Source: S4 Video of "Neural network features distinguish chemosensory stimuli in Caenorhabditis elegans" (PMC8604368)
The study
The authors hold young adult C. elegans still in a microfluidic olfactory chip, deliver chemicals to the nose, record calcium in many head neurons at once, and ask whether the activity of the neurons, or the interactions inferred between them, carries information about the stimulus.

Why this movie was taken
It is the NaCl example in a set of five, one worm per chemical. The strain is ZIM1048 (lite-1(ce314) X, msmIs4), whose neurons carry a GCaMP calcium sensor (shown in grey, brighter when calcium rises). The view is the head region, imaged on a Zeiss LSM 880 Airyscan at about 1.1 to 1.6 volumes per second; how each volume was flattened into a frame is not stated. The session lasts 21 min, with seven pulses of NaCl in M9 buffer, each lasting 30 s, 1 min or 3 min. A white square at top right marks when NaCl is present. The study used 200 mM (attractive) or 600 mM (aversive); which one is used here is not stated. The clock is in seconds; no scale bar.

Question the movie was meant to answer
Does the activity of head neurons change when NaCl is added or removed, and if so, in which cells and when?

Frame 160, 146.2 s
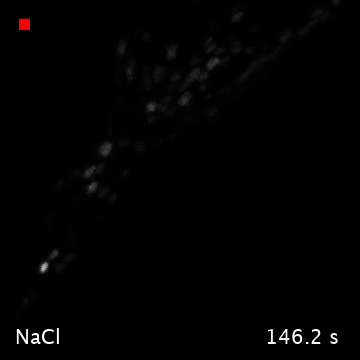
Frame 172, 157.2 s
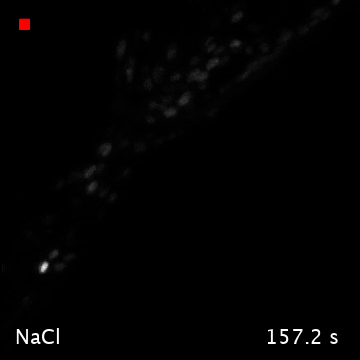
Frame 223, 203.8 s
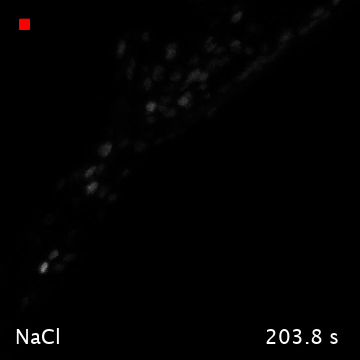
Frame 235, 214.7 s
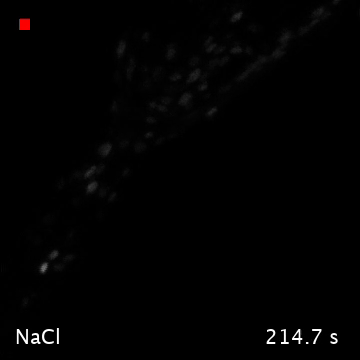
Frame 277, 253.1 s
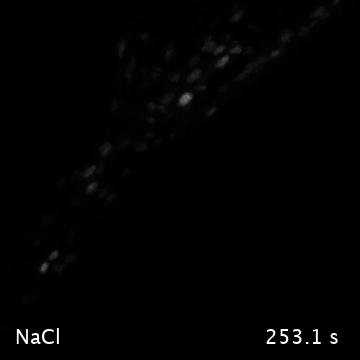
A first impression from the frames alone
The edge neuron bursts when the network state ends, and also at brief interruptions from which the state recovers. Seen: the edge cell flares as the set collapses near 143-146, 171, 204 and 1075-1078 s; at 1078 s it stands out while the set is already dark. It also bursts near 694 and 715 s without a change in salt, and near 1034 and 1054 s, when the whole set dips and then recovers. Known: in restrained worms, some head motor and turn neurons (SMD and RIV classes) fire as backward-command activity ends. Inference: the edge cell could be such a turn-phase neuron, and the two late dips could be failed exits. That would make it a marker, or a cause, of state termination, and would show that the state can be shaken without being ended. Bursts near 102-124 s and before the 660 s onset do not fit an exit-only rule.

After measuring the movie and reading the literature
Head neuron fires as the command state collapses
In one restrained worm, a head neuron fires repeatedly while a group of probable reverse-command neurons is active, and was clearly active at seven of nine moments when that group switched off or briefly dipped, which resembles known turn-related neurons that help end reversals.

What cannot be tested comes first. The movie has no cell labels, no behaviour and no perturbation, and only every third frame was kept. Identity and cause therefore stay open.

A restrained worm's head shows a group of neurons that switch on and off together. Earlier whole-brain work assigns such groups to the backward command; here that is inferred. A small neuron beside the group, almost silent when the group is off, bursts while it is on. It is clearly active at seven of nine falls of the group, at chance level at 412 s and below it at 725 s. Shifting its trace within each bout lowers the peaks at falls (p=0.0008), and a test without hand-picked times agrees (p=0.007).

The link is loose. Only seven of nineteen bursts start near a fall, and six of eleven large ones. After 380 s the correlation drops to 0.19. The cell marks, at most, a raised chance of exit. Its burst starts about when the fall starts, often one sample early, but once late (1076 s), and slow indicator decay could produce an apparent lead.

The two dips at 1034 and 1053 s are real: only the group and two related cells fall, the image does not shift, and the group recovers within seconds. Calling them failed exits is less secure. An off-state cell and a second exit cell stay quiet at the dips, but each is also quiet or slow at some full exits.

Of four other worms, the diacetyl worm repeats the pattern clearly: two cells burst at six of eight falls, and an opposing group rises at the same six. Neither bursts at its one partial dip. The 2-nonanone worm is mixed (eight of eleven falls, uncorrected p=0.002 and 0.022). In the isoamyl worm one cell fires at eight of ten recovering falls but none of four full exits, with conflicting tests (p=0.11 and 0.003). Benzaldehyde was not testable.

The source paper does not analyse this. Its text mentions possible motor-command neurons. S7 Fig should plot this worm's traces unlabelled, but three attempts showed only another worm.

The biology is largely known. RIV and SAAD rise at turns after reversals, and inhibiting RIV/SAA/SMB lengthens reversals (PMC7338056); SAA oscillations grow during reversals (PMC13246447). What is left as new is small: two bursts paired with recovered dips in one worm, worth testing with identified cells at higher rate.

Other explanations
1. The burst causes the fall: 20%. For: it is often level with the start of the fall or a sample early, and in PMC7338056 inhibiting RIV/SAA/SMB or RIV lengthens reversals. Against: 12 of 19 bursts are not near a fall, the 1076 s fall precedes its burst, and slow indicator decay alone can make the fall look late. Needs perturbation and full volume rate; neither is available.
2. An oscillator that runs while the state is on and meets falls by chance: 15%. For: 7 of 19 onsets near falls against 29% of frames, weak late link. Against: shift tests p=0.0008 and 0.007.
3. Movement, focus or bleed-through: under 3%. Shift at most 0.2 px, neighbours do not follow, most ROIs unchanged at the dips.
4. Salt response: under 5% overall. Falls at 144, 171 and 204 s are under steady salt; 17 and 412 s are without salt. But the 725 and 1076 s falls lie within about 5 s of salt removal (722 and 1081 s), so these 2 of 9 are not separable from the stimulus by timing alone.
5. The two dips are complete but short exits blurred by sampling: about 45%. For: the cells used to call them partial are also silent at some full exits. Against: the set keeps 0.11-0.16 of its range at the minimum.

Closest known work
Nearest: PMC7338056 (opened). RIV and SAAD rise at omega turns after reversals; inhibiting RIV/SAA/SMB or RIV lengthens reversals; its model has turn-neuron potential fluctuating during reversal until threshold. It also cites Kato 2015 for sequential AIB-RIV activity in immobilised worms. Same: burst at state end. Differs: moving worms, identified cells, no recovered dips in the passages read.
PMC13246447 (opened): SAA oscillations scale up throughout reversals; SMDV, RMDV and RIV are active in turns; several classes contribute to ending reversals. Same: in-state bursts and end activity. Differs: moving worms, identified cells.
PMC7014571 (opened in part): fast motor oscillations nested in slow command states persist under immobilisation; SMD rhythm was studied in forward states.
PMC13661047 (opened in part): restrained worms, AVA, RME, SMDD and SMDV clusters; no dips in passages read.
PMC8570696 (opened in part): pauses and thwarted reversals after AVA silencing.
Left as new: two bursts paired with partial set dips that recover, in one worm.

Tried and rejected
Whole-field movement and bleed-through: rejected. Exit-only rule: rejected, since 5 of 11 bursts above 0.6 and 12 of 19 above 0.35 are not near a fall. Second exit cell x170,y53: not supported by the untimed test (r=0.33, p=0.22), and low at 5 of 9 falls. Consistent lead at full volume rate: cannot be run, only every third frame was kept.

Other worms, all with cells picked from many ROIs, p uncorrected. 2-nonanone x102,y100: 8 of 11 falls above its null, p=0.002 in the window test, p=0.022 in the rate test, so mixed. Isoamyl x153,y84: 8 of 14 falls, p=0.11 window, p=0.003 rate, 0 of 4 full exits. Isoamyl x103,y142: p=0.0005 window, p=0.32 rate; it follows the falls. My first draft counted 8 of 9 falls and 2 of 4 movies; the counts above replace these.

